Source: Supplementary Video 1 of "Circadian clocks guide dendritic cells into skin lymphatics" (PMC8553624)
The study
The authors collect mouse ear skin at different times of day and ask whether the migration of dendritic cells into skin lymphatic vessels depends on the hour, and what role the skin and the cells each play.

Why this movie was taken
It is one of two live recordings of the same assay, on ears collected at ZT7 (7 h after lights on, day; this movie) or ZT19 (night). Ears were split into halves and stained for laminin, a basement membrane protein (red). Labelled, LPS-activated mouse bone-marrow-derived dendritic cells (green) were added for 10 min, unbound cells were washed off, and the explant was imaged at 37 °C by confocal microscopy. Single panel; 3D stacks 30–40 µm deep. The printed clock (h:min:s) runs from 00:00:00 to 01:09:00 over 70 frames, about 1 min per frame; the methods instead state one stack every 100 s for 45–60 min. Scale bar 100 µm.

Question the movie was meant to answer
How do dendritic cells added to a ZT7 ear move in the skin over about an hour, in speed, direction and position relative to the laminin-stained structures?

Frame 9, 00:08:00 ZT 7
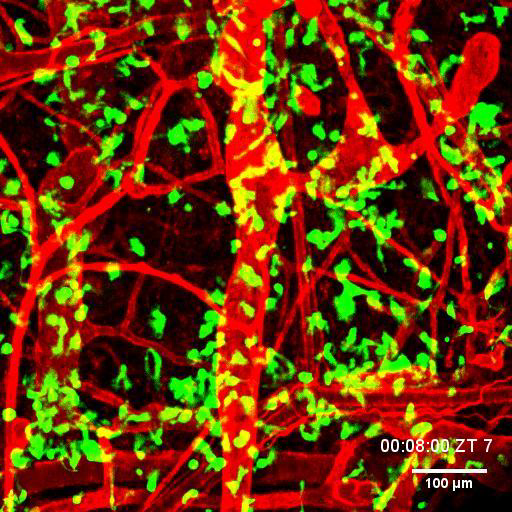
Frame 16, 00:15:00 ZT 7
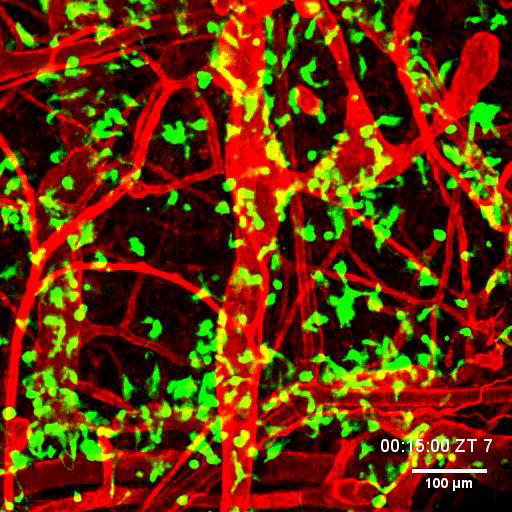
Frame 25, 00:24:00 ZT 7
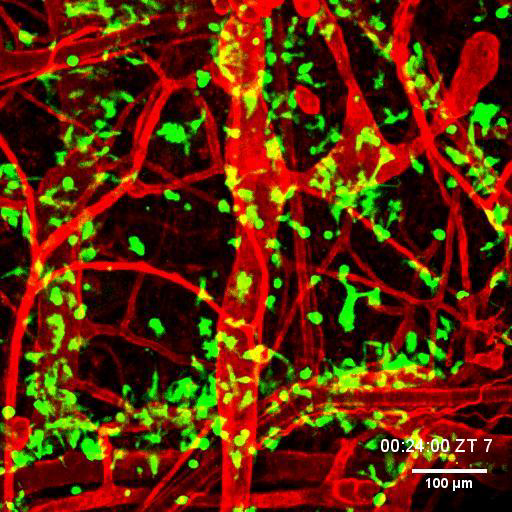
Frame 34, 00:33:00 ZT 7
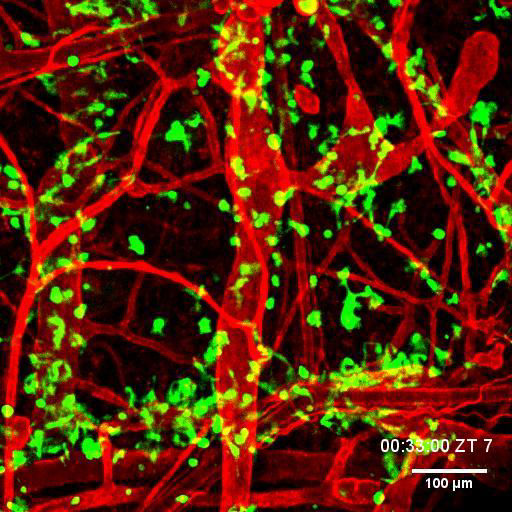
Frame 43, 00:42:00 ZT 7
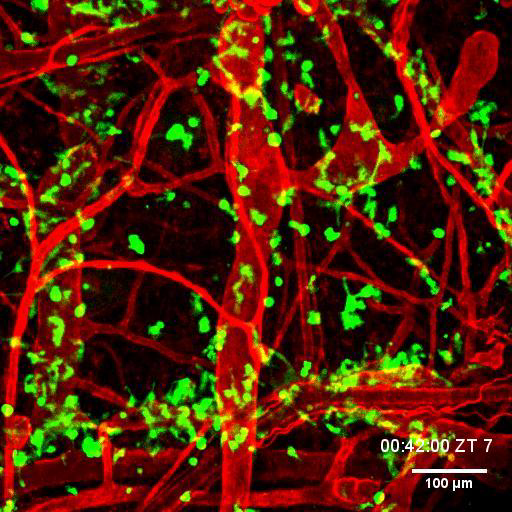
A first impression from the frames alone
Dendritic cells ring a laminin-poor patch on the side branch. Seen: a darker laminin area is present in the branch from the start and stands out by frames 6-16, while the adjoining branch wall is still strong. Cells first lie scattered over the branch and then mostly border this patch, leaving its middle bare. Inference: the patch could be a thin or discontinuous region of basement membrane whose edge holds cells, with central cells leaving or passing deeper; local remodelling by the cells is a more speculative option. Established: dendritic cells use gaps in lymphatic basement membrane. A change of focus, or a lumen seen through an uneven wall, could give the same pattern.

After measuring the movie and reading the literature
Immune cells beside a dim lymphatic-wall patch
In one junction of a vessel that looks lymphatic in mouse ear skin, a dim patch in the laminin-stained wall was there from the start and did not measurably change once the signal was readable, and a few added dendritic cells at a time lingered at its edge, an enrichment too small and too dependent on where the edge is drawn to show that the edge holds them.

The tests that would settle this, z-sections, CCL21 and lymphatic co-stains and cell-free ears, cannot be run on a flat movie, and neither other movie gives a second case. What follows concerns one patch.

Dendritic cells are known to enter skin lymphatics through pre-existing pores in the basement membrane. Here a triangular branch, lymphatic by shape only, carries a dim but laminin-positive area about 100 µm across, visible from the first frame. It does not develop measurably. Its laminin is 0.75 of the adjoining wall at first and 0.67 from frame 21 to the end; the early fall runs with the loss of clipping in the bright wall, from 36% saturated pixels to 2%, and the step is static. The first 15-20 min are uninformative. The cells therefore need not have made it, and the paper's cell-free laminin image shows comparable sharp changes at a junction.

Do cells ring it? Partly. In nine frames from 16 to 52, 25 of 81 object-frames lie on the cross-branch step, which is 19% of the branch area; none of 81 lies on the bright wall, which is 12%. That is one to five cells at a time. Sixteen of 25 tracks touch the step, for a median of 9 frames, and three stay more than 20. The ring is incomplete, and its lower and left sides are largely the vessel outline.

Several results count against a special edge. The border was already enriched and the centre bare in frames 1-4, so the described gathering from a scatter is wrong. No tracked cell clearly left the bright wall to settle at the step, and two late cells moved from the step onto the wall. Random placement gives p near 0.002, but stricter masking gives 0.001 to 0.09 by edge definition and no enrichment for edges drawn from the clipped early frames. Equally bare stretches occur on the trunk, 13 of 118 discs, one with no evident step. Links between cells and laminin steps in other vessels vanished under strict masking, though that test also missed this branch. Colour bleed beside cells is small but real.

Seen: a stable laminin step with a modest excess of cells along it. Untested: whether the edge holds cells, whether they enter, and whether laminin, a fold, a tear or uneven CCL21 is the cue. The source paper shows the field without comment in the passages read. A weak single case of a known theme.

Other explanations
(1) Small numbers plus vessel-outline crowding, about 40%. For: 1-5 cells at the step at a time; 37 of 81 object-frames on outline/other edge, close to its area share; 13 of 118 trunk discs equally bare; null with the early edge. Against: p=0.001-0.014 at tighter edges, two bands well inside the vessel.
(2) Overlap, fold, tear or depth difference: the bright wall is a second layer and cells sit between or beneath, about 20%; overlaps with the best explanation. For: flat movie from a 30-40 µm stack; ears are split by hand. Against: nothing decisive; no z data.
(3) Patchy CCL21 rather than laminin sets where cells rest: untestable here. For: Extended Data Fig. 5d,e shows uneven extracellular CCL21 around vessels; PMC3581585 reports patchy CCL21 on collectors.
(4) Laminin removed by the cells, under 5%. For: apparent fall to frame 16. Against: it tracks clipping; plateau after. The clipped first 15-20 min are uninformative.
(5) Colour bleed drawing the edge, under 5% alone. For: -5 grey levels beside cells. Against: a step of about one third, visible where cells are absent.

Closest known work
Nearest opened: PMC3856852, a review stating that dendritic cells enter lymphatics through pre-existing basement-membrane pores (portals) near CCL21 depots, citing Pflicke & Sixt 2009 (PMC2806476, not openable). Same: dendritic cells, skin lymphatics, pre-existing weak places. Left as possibly new: a single dim but laminin-positive area about 100 µm across with cells at its border; entry not shown. PMC3581585 (opened): live-stained ear, patchy CCL21, a leukocyte pausing 8 min at a collecting-vessel basement membrane. PMC11294460 (opened): crossing at multicellular junctions, cell scale. PMC3448630 (opened): neutrophils use and enlarge low-matrix regions in blood venules; no enlargement here. PMC8161367 (opened): thin fenestrated capillary membrane, thick collector membrane.

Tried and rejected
Laminin loss or patch growth: ratio flat from frame 21, step static. Cells migrating from bright wall to the edge: my earlier wording, withdrawn, no tracked cell does so cleanly. A general link of cells to laminin steps: lost under strict masking. Second dim window on the lower trunk (y 325-385): rim confounded by a crossing capillary. Cell band at the trunk constriction (y 88-100, occupancy up to 0.93): too few uncovered pixels to read laminin; possibly a valve or fold. First right-arm region lay on the vessel edge, discarded.

